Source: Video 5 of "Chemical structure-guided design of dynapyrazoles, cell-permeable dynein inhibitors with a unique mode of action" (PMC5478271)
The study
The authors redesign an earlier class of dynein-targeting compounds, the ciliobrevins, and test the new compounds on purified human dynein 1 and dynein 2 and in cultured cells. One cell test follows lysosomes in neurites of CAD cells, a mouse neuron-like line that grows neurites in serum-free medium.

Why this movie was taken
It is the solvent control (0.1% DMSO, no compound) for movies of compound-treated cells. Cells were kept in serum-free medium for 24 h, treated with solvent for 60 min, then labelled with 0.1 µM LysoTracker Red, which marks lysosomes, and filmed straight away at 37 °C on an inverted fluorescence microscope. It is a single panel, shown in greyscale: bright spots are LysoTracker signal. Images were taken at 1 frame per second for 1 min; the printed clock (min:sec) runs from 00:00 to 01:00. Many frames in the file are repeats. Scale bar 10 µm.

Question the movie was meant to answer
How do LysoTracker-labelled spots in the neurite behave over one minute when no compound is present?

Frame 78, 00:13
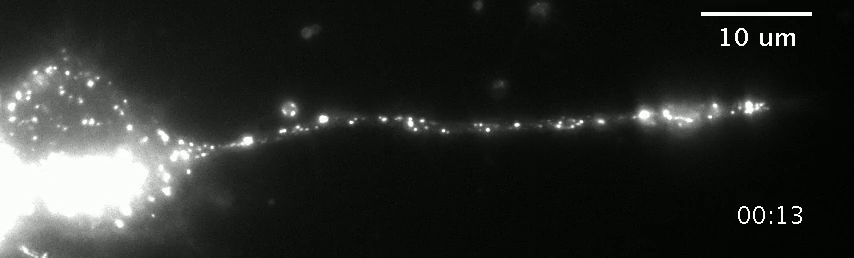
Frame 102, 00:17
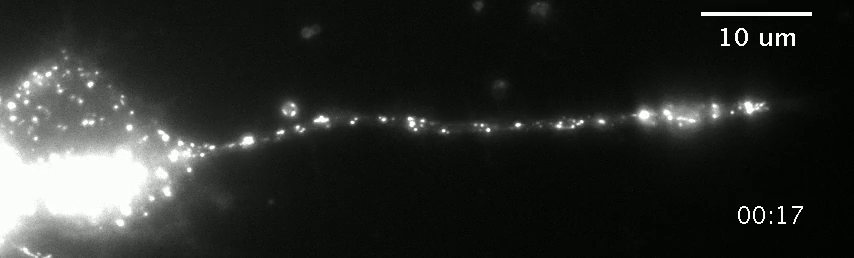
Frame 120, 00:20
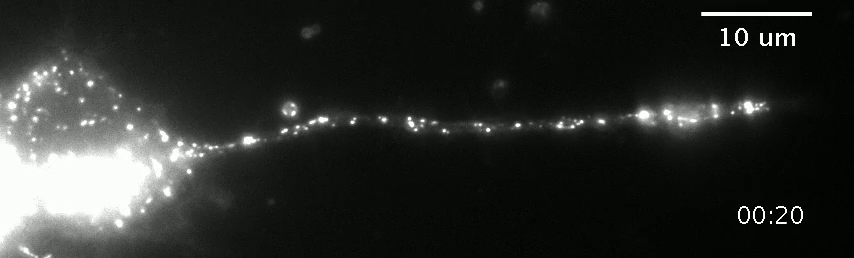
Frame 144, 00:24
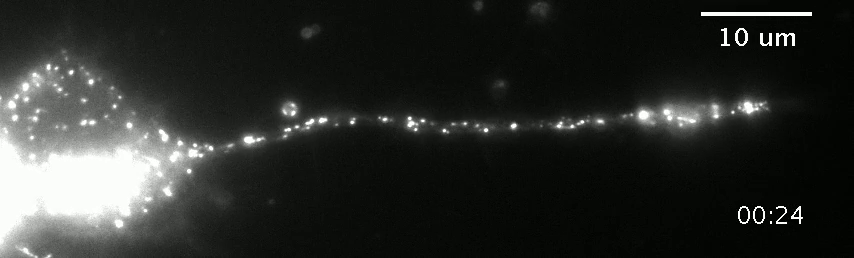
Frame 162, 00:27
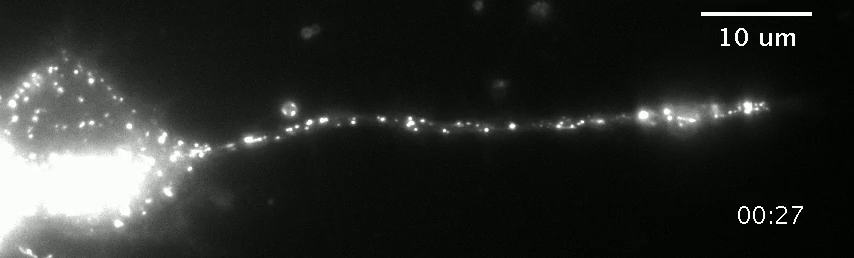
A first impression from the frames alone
A loose group of lysosomes shifts from the soma funnel into the neurite mouth, then stalls there. Seen: early on, a compact bright cluster of several lysosomes sits in the funnel and the neck beyond it holds only scattered small ones. From about 00:13 the neurite-side part of the cluster loosens. By 00:22-00:27 a bright group lies nearer the neck, and by 00:37-00:40 a dense group occupies the mouth about 2-2.5 µm from where it began. The soma-side remainder of the cluster stays in place. The group still occupies the neck at 01:00, shuffling without clear onward passage. Earlier notes treated these as separate local steps; read together they look like net loading followed by a queue. Inference: lysosomes may be recruited together onto a track into the neurite and held at a checkpoint, such as a cytoskeletal barrier or a microtubule gap. At least one soma-ward lysosome joins the same group at about 00:39, so entry from both sides could produce part of the crowding.

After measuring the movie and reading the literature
Some lysosomes drift together into a neurite's mouth
In one event in one untreated nerve-like cell, part of a small cluster of lysosomes drifted roughly 2.5 µm from the cell body into the mouth of its long extension over about 20 seconds and mixed with lysosomes already there, but nothing shows that a checkpoint held them.

The first reader saw a cluster of lysosomes leave the soma funnel and settle in the neurite mouth. This happened once, in the one control cell the paper provides. Two things must be said first. Counting spots in fixed boxes, the reader's own test, shows no clear gain at the mouth, because spots merge and saturate. And every member of the group could not be tracked singly.

Brightness and the images themselves do show a transfer. The file holds 61 unique one-second images. The neurite-side part of the cluster loosens at 0:13-0:19, regroups nearer the neck at 0:22 and reaches the mouth from 0:31, about 2.5 µm away at roughly 0.1 µm/s. A brightness peak passes through successive bins of the corridor. In matched time bins, bright area falls by 0.55 µm² in the funnel and rises by 0.38 in the mouth and 0.46 in the first shaft stretch. Total corridor signal rose by up to 41%, so the funnel was not the only source. Two neighbours beside the path stayed within 0.2 µm, but two others also moved outward by 0.5-1 µm, so a local shared movement is not fully excluded.

The stall is partial and the group is mixed. Some lysosomes were at the mouth from the first frame, and one came in from the shaft between 0:38 and 0:56. At 0:40 part of the group stepped about 1 µm farther and paused. The dense patch stays for about 30 s in a neurite where many lysosomes stand still, as Figure 5K of this cell shows. No marker tests a barrier or a microtubule gap.

The event ranks first or joint first among windows along the neurite, but narrowly (0.75 against 0.67 µm; 0.65 against 0.63 µm²). Its speed lies in the paper's commonest control class. The simplest account is several ordinary moves falling together. Batch release is possible and untested. Two treated cells show little rearrangement, but they hold few funnel lysosomes.

The paper plots this cell in Figure 5 without comment on the funnel. The nearest work, in hippocampal neurons, already places lysosome gathering and entry at a pre-axonal region. Cargo clusters in the initial segment when myosin-V is recruited, and lysosomes are described as largely nonpolarized. What is left as new is one near-simultaneous entry, seen once: a modest case of a known kind.

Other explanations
(a) Release or carriage as a unit, on one track or on a moving microtubule or ER strand (about 14%). For: the group stays compact 0:22-0:28 and moves one way. Against: it left in pieces and trailing members fell behind or turned back 0:32-0:36. No track is labelled, so untested. 
(b) Local mechanical movement or cytoplasmic flow of part of the funnel (about 8%). For: 2 of 5 neighbours also moved outward. Against: two neighbours beside the path stay within 0.2 µm, the lower spot moves mostly after the group (0:30-0:42), and the upper one reverses. 
(c) A checkpoint at the mouth, such as an actin barrier or microtubule gap (about 5%). For: the patch stays near x≈212 for about 30 s. Against: part advances at 0:40, a spot from the shaft comes inward to the same place, stationary spots occur along the whole neurite (Figure 5K), and 30 s is short. Untested: no cytoskeletal marker. 
(d) Focus, saturation or bleaching artefact (about 1%). For: saturation, and the 41% rise in corridor signal. Against: a peak travels through successive bins and fixed spots keep their sharpness.

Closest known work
Nearest: PMC8302662 (opened in passages): in rat hippocampal neurons, ER tubule-lysosome contacts at a somatic pre-axonal region promote lysosome fission and entry to the axon; losing ER tubules or P180 makes enlarged lysosomes gather there. Control proximal axons had 32 of 37 lysosomes motile, both directions, over 300 s. Same: lysosomes gather at the base of the process and enter it. Left as new: only that several enter within the same ~20 s, in a CAD cell, seen once. 
PMC5581344 (opened in passages): forced myosin-V recruitment stalls and clusters kinesin-driven peroxisomes at the initial segment. Same: outward cargo stops as a cluster near the base. Different: engineered, over minutes, other organelle. 
PMC4814528 (opened in passages): review calling lysosomes largely nonpolarized, which speaks against a default barrier. 
PMC13734103 (opened in passages): initial-segment microtubules restrict KIF1A-driven degradative lysosomes in mature, not immature, neurons. 
PMC6823667 (not opened, abstract only): crowding and stalled cargo in axons.

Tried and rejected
Spot counting did not show the transfer. Nearest-peak tracking swapped identity in the crowd (upper2 and lateral; lower, incoming and group-lead); anchored best paths replaced it, but the soma-side path there hopped between parts of one structure (weakest peak 7.4), so that neighbour is not used as still. My earlier statement that loss and gain were equal (0.55 and 0.56 µm²) compared different time bins; in the same bins they are 0.55 lost and 0.38 gained in the mouth plus 0.46 in the shaft, so I withdraw the equality. I also withdraw that signal in the first 2 µm of shaft rose as net loading: it was 4392 at the start, fell to 2784, then rose to 6233, so part is return of earlier signal. Drift from out-of-focus debris by phase correlation was unusable. The debris ring left its test window.

